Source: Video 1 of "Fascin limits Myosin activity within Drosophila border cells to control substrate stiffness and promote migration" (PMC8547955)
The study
The authors use the Drosophila egg chamber (follicle) at Stage 9, when a group of 8-10 border cells moves collectively between the large nurse cells towards the oocyte, to ask whether the actin-bundling protein Fascin affects non-muscle Myosin II in the border cells and in the nurse cells they move on.

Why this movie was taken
It is the control, heterozygous for a fascin-null allele (fascin sn28/+), for comparison with a fascin-null follicle filmed the same way. The single grey channel is MRLC-GFP, the GFP-tagged Myosin regulatory light chain (Spaghetti squash) under its endogenous promoter; brighter means more MRLC-GFP. One dissected live follicle in agarose, one panel; maximum projection of 2-5 confocal slices, one image every 30 s, printed clock 0 to 3120 s, brightened for display. Scale bar 20 µm. The caption says anterior is to the right, but the matching figure says migration is to the right, which would put anterior on the left; the caption is probably wrong.

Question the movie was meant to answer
Where is MRLC-GFP on the border cell cluster of a control follicle, and how, if at all, does its pattern change over time?

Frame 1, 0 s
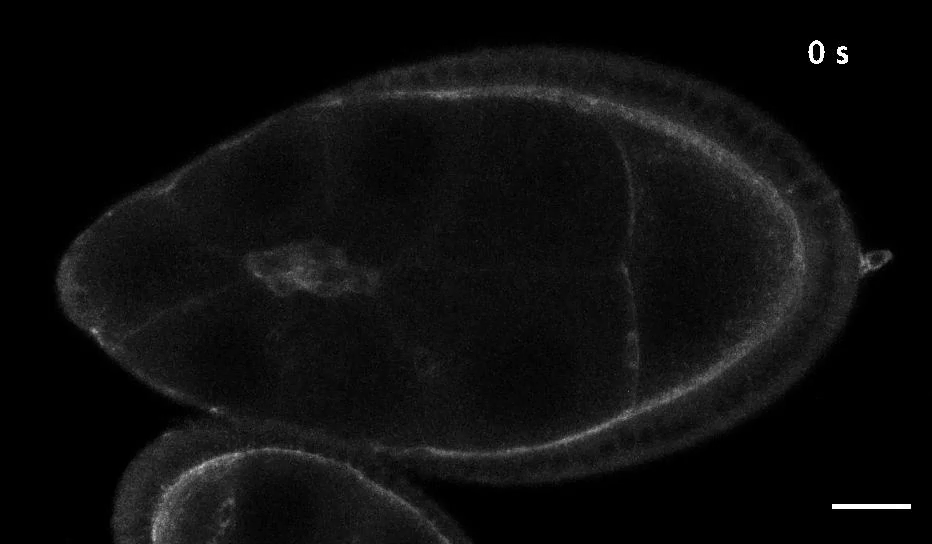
The border cells are crossing the nurse cell compartment as a single group, already detached from the anterior epithelium and nearly halfway to the oocyte. The tapered anterior end lies behind them, and the oocyte, capped by columnar follicle cells, lies about 65 µm ahead, which supports migration to the right despite the caption. In other work, motile border cells surround two central polar cells and follow guidance cues from the oocyte, gripping nurse cells through E-cadherin (PMC7200163). Their front cells extend actin-rich protrusions, while Myosin II contracts the cortex to retract the rear, restrain side protrusions and resist compression by the nurse cells.

MRLC-GFP reports where the myosin light chain is, not directly whether it is active or how much force it makes. It is enriched along the follicle cells' apical surface facing the oocyte and faint on nurse cell cortices. The cluster stands out against these nurse cells: it is elongated along its path, with patchy signal at its edges, a short bright stretch near the rear, and more in the middle, probably at contacts between cells. A dimmer, tapered front may be a protrusion. This control, with one fascin copy, will show whether those patches persist or come and go as the cluster moves.

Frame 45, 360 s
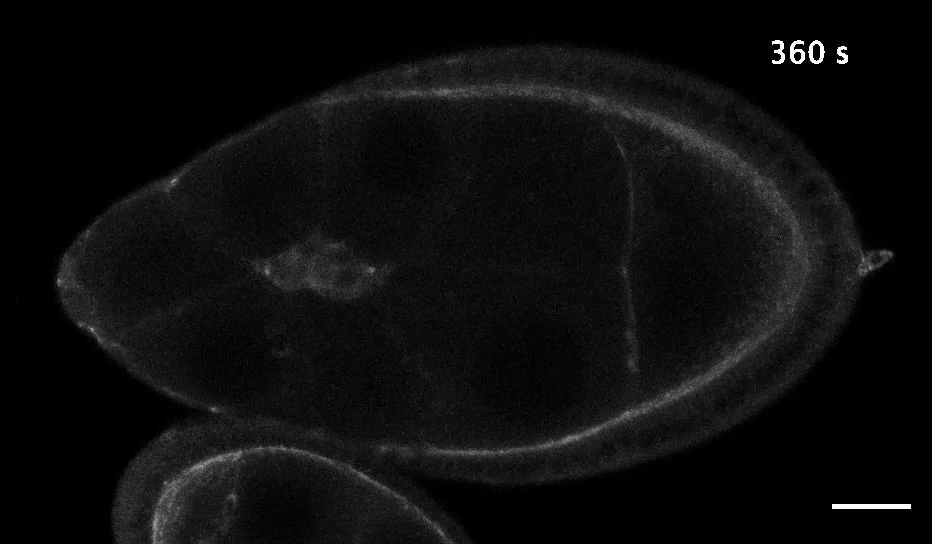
The border cells are assembling Myosin II at different parts of their shared outer cortex in turn, rather than holding one stable ring; each patch probably marks local, short-lived contraction, though no edge visibly pulls in sharply beneath one here. MRLC-GFP first outlines a curved cell edge on one flank near the rear, and by 180 s it forms bright patches at the rear, along that indented flank and near the front. Within a minute that flank has faded while signal rises in the middle and beside the front. A streak then marks the rear, and by 360 s compact foci sit at the rear and just behind the faint leading tip. Individual patches thus last roughly one to two minutes, though some may leave the few slices imaged.

The cluster gains only about 3 µm, around 0.5 µm/min, as its outline shifts and its front half rounds out. Recurring rear patches fit tail retraction, but the rear moves up only about 2 µm; the front focus might restrain or retract the protrusion. Nurse cell cortices stay faint.

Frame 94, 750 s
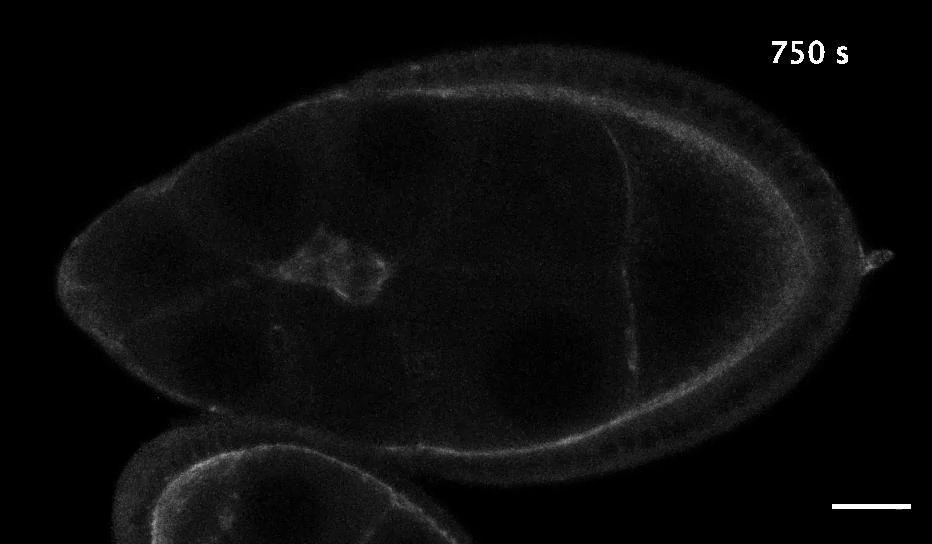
The border cells are retracting their rear while their leading edge stalls, so the group shortens even though its middle still moves forward about 3 µm. The front stays within about 1 µm of where it was, while the bright trailing edge moves forward roughly 5 µm, mostly between 540 and 630 s, leaving a faint thin tail that may partly be an interface between nurse cells. One flank is drawn out to a side corner where a nurse cell boundary meets it, and that corner hardly moves while the cell bodies pass it.

MRLC-GFP gathers at the rear as a streak at 480–510 s, low patches at 540 s and a compact focus at 600 s, so Myosin II is in the right place and at the right time to pull in the tail, though this timing does not prove it does. Elsewhere the two foci of 360 s give way within a minute to short arcs along the flanks. By 750 s, MRLC-GFP lines the leading face and one front flank, and the faint tip has almost gone, leaving a blunt front. Probably the cortex there is withdrawing or restraining the protrusion, although the tip could have left the imaged slices.

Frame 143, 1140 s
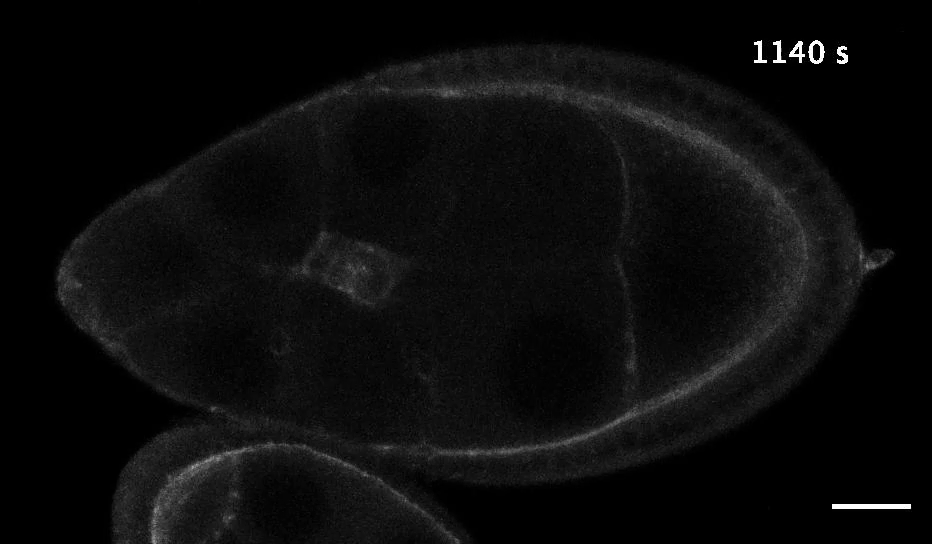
The border cells have resumed forward movement, with the rear still closing up slightly faster than the front extends. The trailing edge gains about 5 µm and the front about 4 µm, more than half of the front's gain coming after 990 s, when a faint tip reappears ahead of the blunt face. The group becomes a compact block; its rear side corner stays where a nurse cell boundary meets it, so that corner is probably wedged or adhering there while the tapered rear draws up level with it.

MRLC-GFP dips along the leading face at about 840 s, returns as a bright edge at 930–960 s, then fades from 990 s to its lowest by 1140 s. It also gathers at the base of the tail at 870–930 s as the tail narrows. Strong patches mark one flank at 1050–1110 s; by 1140 s these have faded and signal is stronger in the group's middle, perhaps at cell contacts or on surface overlying that plane. The front advances as myosin finally leaves it, which fits released restraint, although signal could equally thin out because a protrusion is extending.

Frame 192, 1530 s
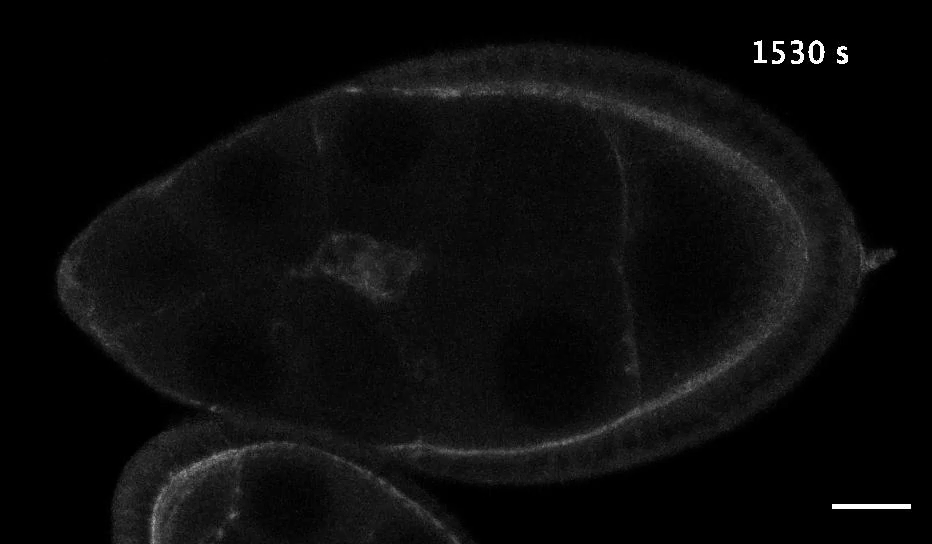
The border cells are moving slowly toward the oocyte, while one flank repeatedly assembles Myosin II and bends inward. The front gains about 3.5 µm overall: it holds with a blunted tip until about 1260 s, then extends. The rear stays linked to a thin tail, perhaps partly an interface between nurse cells, as the cell bodies move ahead of it, and the wedged side corner has rounded off by 1530 s, so the grip suggested there has probably loosened.

MRLC-GFP forms a focus on the other flank at 1200–1230 s, weakens at 1260 s while the tail base brightens, then returns as an arc, a sharp focus and a streak between 1320 and 1500 s. The flank is concave there, which fits local contraction, although a bulging nurse cell could also press it in. By 1530 s the streak has dispersed and weaker signal lies farther forward. This site stays enriched for about three minutes, so some assemblies outlast the usual one to two minutes or are renewed in place.

The nurse cell boundary that meets the side corner also brightens along part of its length at about 1290–1440 s and then dims, which may be nurse cell myosin or a small focus shift.

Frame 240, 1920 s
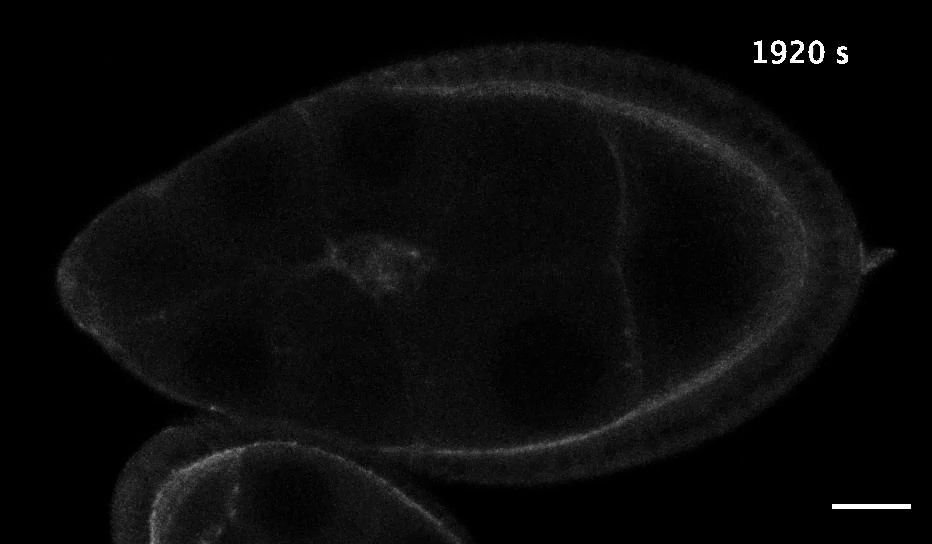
The border cells continue slowly toward the oocyte and pull clear of the nurse cell boundary that held their side corner. The front gains about 3 µm, mostly after 1710 s, and the main cell bodies move up about as much. From about 1680 s that boundary and the line trailing the group meet at the group's rear in a Y-shaped junction, probably as nurse cells close up in its wake.

MRLC-GFP sharpens into a focus on the forward part of the flank at 1590 s, stays there as an arc until 1680 s and then weakens. It next concentrates at the rear, as a short streak at 1740–1770 s and along the tail base at 1800–1860 s, while the flank brightens again. By 1920 s separate foci mark the rear, flank and front edge. This again fits local, alternating contraction, perhaps including rear pulling.

The rear streak runs along the nurse cell boundary at the junction, and that whole boundary is about one and a half times its usual brightness at 1710–1800 s. Nurse cell myosin may therefore contribute to the rear signal, although another boundary brightens at the same time, so a small focus shift is possible.

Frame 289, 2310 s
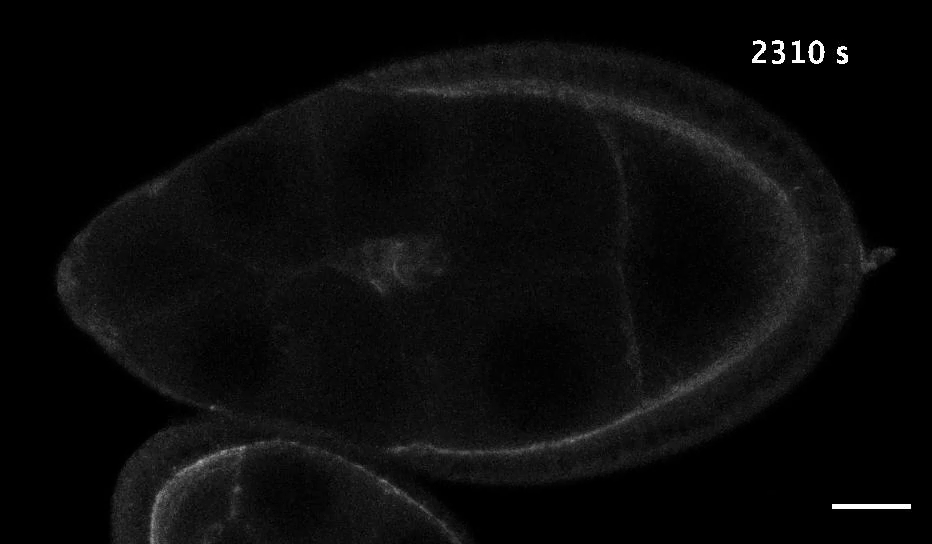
The border cells move toward the oocyte with their rear closing up faster than their front extends, leaving a more compact group about 45 µm from the oocyte. The front gains about 3 µm, mostly by 2070 s, when a faint rounded edge lies ahead of the brighter cell bodies, and then nearly holds. The rear closes by roughly 6 µm, beginning while the front is still moving. From about 2070 s one flank is drawn to a corner where a second nurse cell boundary meets it.

MRLC-GFP leaves the rear and front foci within one to two minutes. Meanwhile a line of signal forms across the group's middle by 1950–1980 s, and by 2040 s rounded cells are outlined. This inner line blurs at times but stays in place relative to the cells as they advance, and sharpens into an arc at 2280–2310 s, so it is probably a contact between border cells, or with the polar cells, where control clusters also carry some myosin in other work (PMC7200163). By 2310 s a streak marks the drawn-out corner, which fits local pulling there.

The nurse cell junction stays behind, its boundary now faint again. The rear focus of 1920–1950 s lay where border and nurse cells meet and could belong to either.

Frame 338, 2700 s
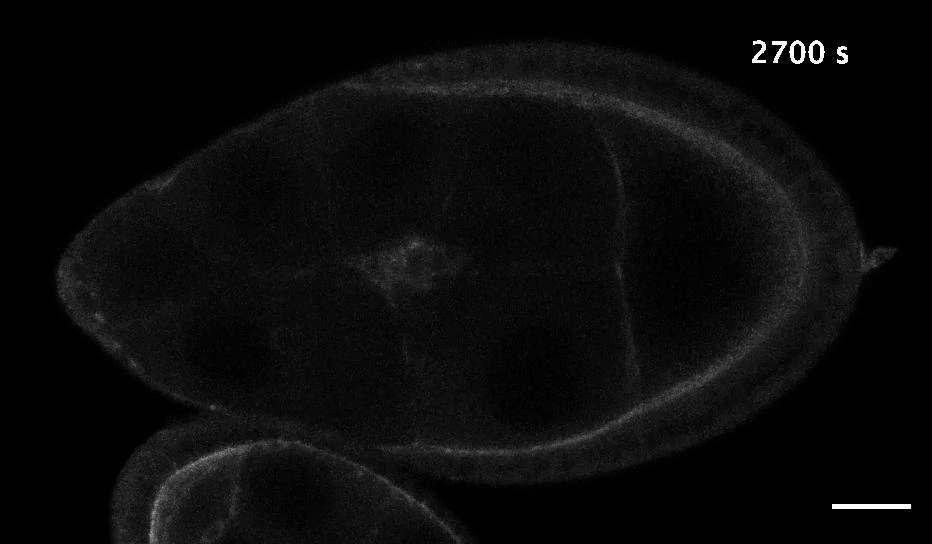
The border cells first close up their rear and then reach forward, so the group shortens until about 2520 s and stretches into a diamond by 2700 s. The rear gains about 3–4 µm, mostly in the first half, and the front about 4 µm, mostly after 2520 s as a faint tapered tip. One side corner draws to a point where a nurse cell boundary meets it, probably wedged or adhering there while the cell bodies move on.

MRLC-GFP holds the line across the middle until about 2640 s, joined at 2370–2490 s by a ring around a rear cell. Lasting more than ten minutes within the group and moving with it, this line fits a contact between cells far better than a brief cortical contraction. The corner streak shrinks to a spot by 2430 s, which flares at 2460 s; the rear end brightens at 2550 s, and by 2700 s small foci mark the flank opposite the drawn-out corner. Edge myosin therefore still changes places, without a strong rear focus while the rear lags.

The nurse cell boundary at the drawn-out corner becomes slightly clearer, perhaps from tension or a shift in focus.

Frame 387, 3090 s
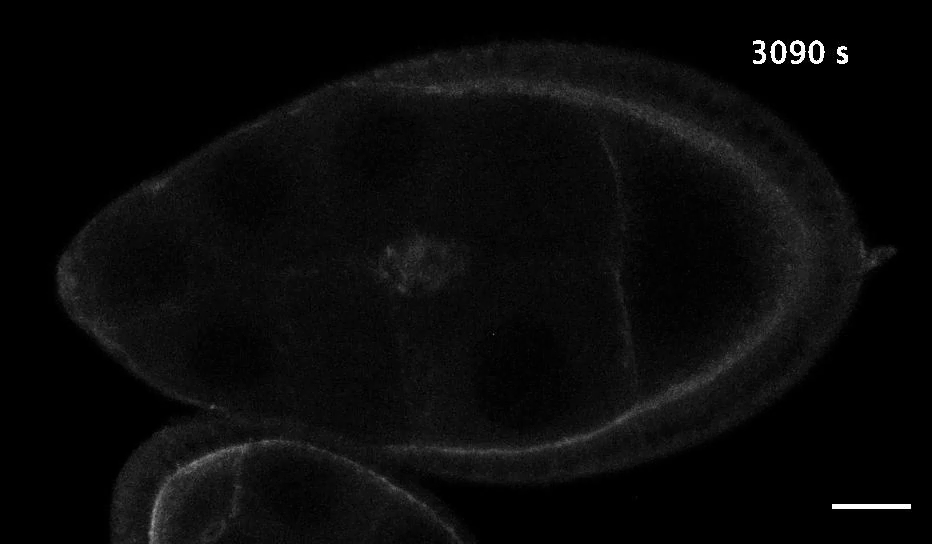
The border cells are pulling in their rear and their drawn-out side corner while the front nearly holds, so the diamond shortens and rounds up. The rear closes by roughly 6 µm, and the front gains no more than about 2 µm.

MRLC-GFP outlines rounded cells within the group at 2760–2820 s. It then concentrates as a bright streak along the rear side corner at 2850–2910 s, peaking at more than twice the group's mean, while that corner draws in by 1–2 µm; the streak disperses over the next minute or so. This coincidence fits local Myosin II contraction freeing an edge wedged or adhering at the nurse cell boundary, although that grip could simply have loosened. A compact focus appears toward the rear at 3000–3030 s, and by 3090 s short streaks mark the rear edge.

Over some 50 minutes the group's centre has moved about 27 µm, roughly 0.5 µm/min. Throughout, edge assemblies have kept forming and dissolving. Nurse cell cortices have stayed much fainter, with passing rises on the boundaries beside the group that may be their own myosin or small focus shifts.

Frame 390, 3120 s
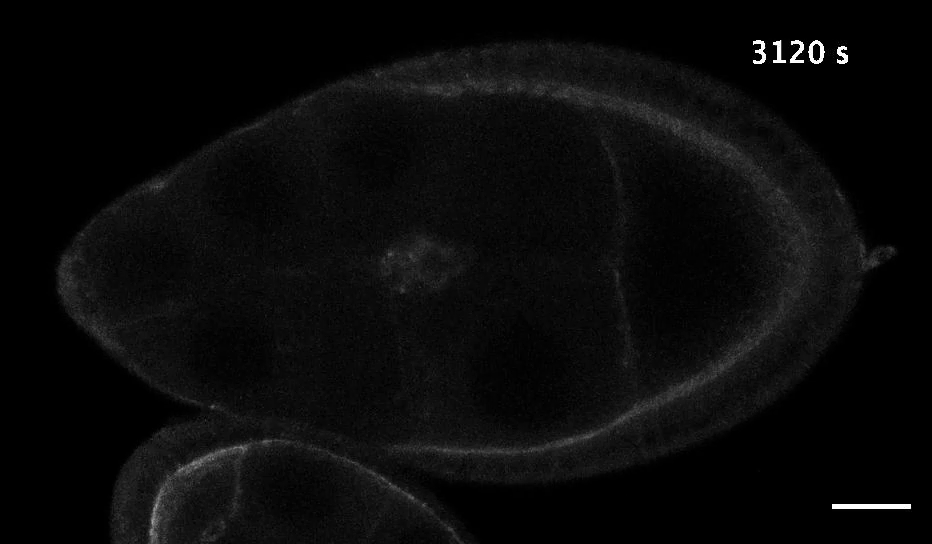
The border cells do not measurably advance in these last 30 s, as expected at about 0.5 µm/min, and they end still among the nurse cells, roughly 40 µm short of the oocyte. Their MRLC-GFP does shift slightly: the short streaks at the rear edge shrink to small spots, including one at the rear side corner, and fainter signal outlines a rounded, darker cell body in the front half. A single frame cannot separate myosin disassembly from flicker or a small focus shift, but the change fits the turnover seen throughout.

In this control, then, Myosin II forms patches on the border cells' edges that mostly last one to a few minutes, often at the rear or a flank, alongside longer-lived signal within the group, probably at cell contacts. Several rear patches accompanied retraction, but the rear also lagged or closed up without a strong focus, so MRLC-GFP alone does not establish what drives it. Nurse cell cortices remain faint.

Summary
The border cells travel as one group between nurse cells toward the oocyte. In other work, their front cells reach forward, retraction occurs mainly at the rear, and contractility restrains protrusions (PMC6718686). Over 52 minutes the front gained about 22 µm and the rear about 32 µm, so the group went from roughly 35 to 24 µm long as its centre advanced 27 µm, at about 0.5 µm/min. It ended nearly 40 µm short of the oocyte.

The edges moved unevenly. The rear pulled in at 540–630 s while the front stalled; the front resumed after 990 s as myosin faded there; a flank bent inward with repeated myosin at 1320–1500 s; the rear closed up from about 1980 s; the group stretched into a diamond by 2700 s and rounded up by 3090 s. Meanwhile MRLC-GFP kept gathering and dispersing at different edges. Local contraction probably drives some of these shape changes, but MRLC-GFP shows where myosin is, not its activity or force.

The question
MRLC-GFP is on the outer edges of the border cell cluster as patches, arcs and foci, as in other control clusters (PMC7200163), and also within it, probably at cell contacts. The edge pattern is dynamic: a patch typically lasts about a minute, few last more than two or three, and they shift among rear, flanks and front. One flank is favoured for roughly the first 25 minutes, so fast turnover rides on a slower bias. Clear examples are the rear and flank at 180 s, the leading face at 750 s, the flank at 1320–1500 s and the side corner at 2850–2910 s. An inner line persisted from about 1950 to 2640 s.

The movie answers clearly for this follicle, but only partly overall: the few slices can miss patches, 30 s intervals miss fast events, dimming of about a third limits intensity comparisons over time, and one control cannot show Fascin's effect.

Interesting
1. The group's side corners form where nurse cell boundaries meet it and move far less than the cell bodies passing them (one from about 360 to 1170 s, another from about 2070 to 2900 s); the second drew in as a myosin streak lit it (2850–2910 s). Nurse cell junctions may act as grips or wedges that contraction releases. Fairly sure of the corners and the coincidence, unsure of the cause. Test by imaging MRLC with membrane and E-cadherin markers, then locally inhibiting myosin optogenetically.

2. Nurse cell boundaries rejoin behind the group in a Y-shaped junction from about 1680 s, and the boundary there brightens about one and a half times at 1710–1800 s before fading. Nurse cells may close together behind the group and briefly recruit their own myosin, which might help push it or prevent backsliding. Fairly sure of the junction, unsure of nurse cell recruitment, since a focus shift could contribute, and of any push. Test with nurse cell-specific MRLC and membrane labels and laser cuts behind the group.

3. The oocyte's anterior boundary is brighter than most nurse cell boundaries, and part of it shifts about 3 µm toward the group. This could mean oocyte growth or altered pressure, with border tension higher there. Low confidence, since a focus change could contribute. Test with recoil after laser cuts and full-volume imaging.

